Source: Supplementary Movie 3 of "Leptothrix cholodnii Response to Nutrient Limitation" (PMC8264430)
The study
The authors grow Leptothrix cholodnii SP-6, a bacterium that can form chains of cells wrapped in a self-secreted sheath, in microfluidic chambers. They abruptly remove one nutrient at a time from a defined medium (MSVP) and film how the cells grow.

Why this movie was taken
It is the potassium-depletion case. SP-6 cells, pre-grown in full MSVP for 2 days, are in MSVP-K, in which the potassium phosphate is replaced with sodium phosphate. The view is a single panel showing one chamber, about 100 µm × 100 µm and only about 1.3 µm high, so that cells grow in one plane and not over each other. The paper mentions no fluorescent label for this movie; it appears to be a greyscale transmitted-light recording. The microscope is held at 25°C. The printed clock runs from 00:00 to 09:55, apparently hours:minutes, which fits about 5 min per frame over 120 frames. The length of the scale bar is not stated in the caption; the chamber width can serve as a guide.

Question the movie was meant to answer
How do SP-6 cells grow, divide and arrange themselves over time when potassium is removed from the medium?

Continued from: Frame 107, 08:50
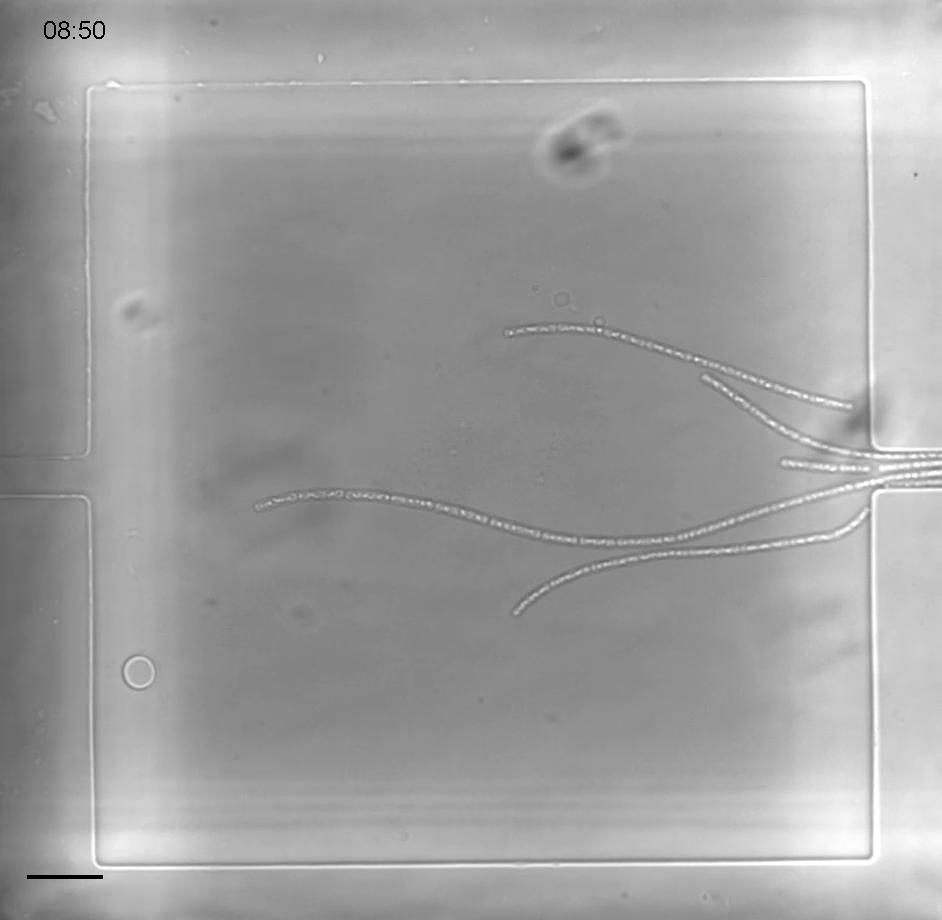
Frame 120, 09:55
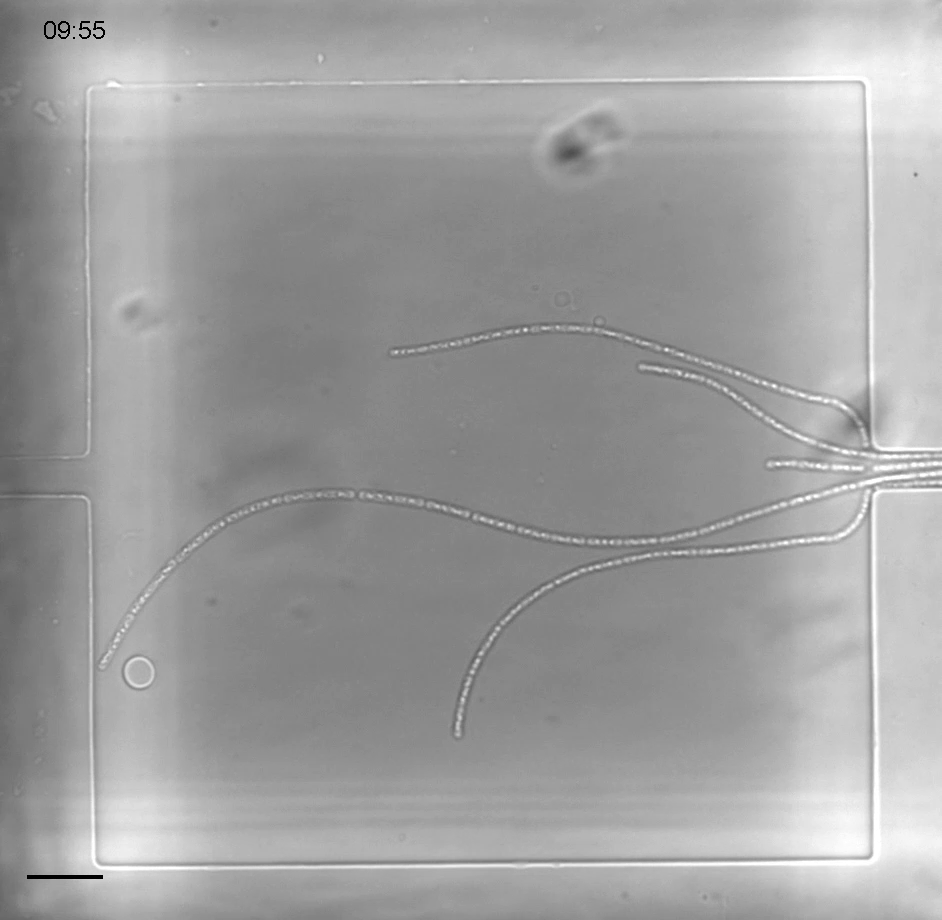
The free SP-6 chains are still growing nearly ten hours into potassium removal. In 65 minutes the resident lengthens from about 49 to at least 68 µm and the immigrant from about 47 to 65 µm, a doubling time near 135 minutes. The resident has grown about 18-fold, roughly four doublings, so the slow spells between 06:15 and 07:35 were not the start of a progressive potassium limitation. Trace potassium with efficient uptake, or a low requirement, are possible reasons.

The immigrant now repeats the resident's response to confinement. Its channel-facing pole reaches the wall around 09:10 and bends toward the mouth, while its free pole accelerates from about 1.5 to nearly 4 µm per 10 minutes. Blocking one end thus redirects elongation to the other. The resident's own blocked end has stopped at the edge of the mouth, beside the leading filament.

The leading filament's tip advances nearly 30 µm, curving across to the far wall and entering the gap beside the droplet. Growth within the chamber can supply this. These long chains stay joined and show no collapse. The middle filament is the exception: the gap at the mouth persists between its two parts, and the part ahead lengthens by only about 1 µm. A sheath that might bridge the gap remains unresolved.

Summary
Leptothrix cholodnii cells elongate, divide across the long axis and can stay joined as chains. Here that program ran for nearly ten hours without supplied potassium. The lone resident rod lengthened slowly at first, from 3.8 to 6 µm by 02:30, speeding up as it went. A second rod entered from the channel by 00:50. From about 03:45 both doubled roughly every 110–135 minutes, apart from short shared slow spells near 05:20, 06:25 and 07:25 from which they recovered. By 09:55 the resident had reached about 68 µm and the immigrant about 65 µm, both as flexible, joined chains. Filaments in the channel also advanced into the chamber, probably pushed by growth behind them. When the resident (about 08:20) and immigrant (about 09:10) met the wall, the blocked ends bent and the free ends sped up. In one channel filament a joint opened from about 07:45 and its front cells grew little. Repeated pale phases were focus changes, not lysis.

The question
The movie answers this largely. Growth continues for about four doublings (03:45, 07:15, 09:55). In the study's companion movie in full medium, chains start equally slowly and then double every 125–160 minutes, so potassium removal caused no visible growth defect on this time scale. Only two free chains were followed in each, so small effects could be missed. Division is readable indirectly: breaks between rows of granules halve the resident by about 03:45, quarter it by 06:10 and cut it into eighths by 08:50, in step with its length. Cells arrange themselves as single, unbranched, curving filaments. The long chains do not fragment, unlike those in the companion phosphorus-free movie, which come apart into spaced pieces. A sheath is not resolved. Without a potassium measurement, the movie cannot show whether trace potassium, scavenging or low need sustains growth; in other bacteria the KdpFABC pump supports survival when potassium is scarce (PMC7535926).

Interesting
First, the resident's breaks keep the same relative positions while it grows severalfold, even after one end is blocked. Growth is therefore spread evenly along the chain, and chains must slide lengthwise. Yet established parts hardly move sideways, so surface fibrils or a sheath may restrain them; drag could suffice. Track granules and test fibril-deficient mutants.

Second, the slow first two hours also occur in full medium, so they are probably recovery from loading and not a response to potassium loss. The later slow spells hit both rods together, last about 20 minutes, reverse, and mostly coincide with unsettled focus or illumination. A temperature change is my guess; log temperature to test it.

Third, the middle filament's front cells lengthen only about 20% after 07:35, while the free rods double, and a gap of over 1 µm opens behind them. They share the chamber with fast growers, so poor health of individual cells is likelier than shortage. A viability dye and a sheath stain would show whether they are dying, and whether a sheath still bridges the gap.

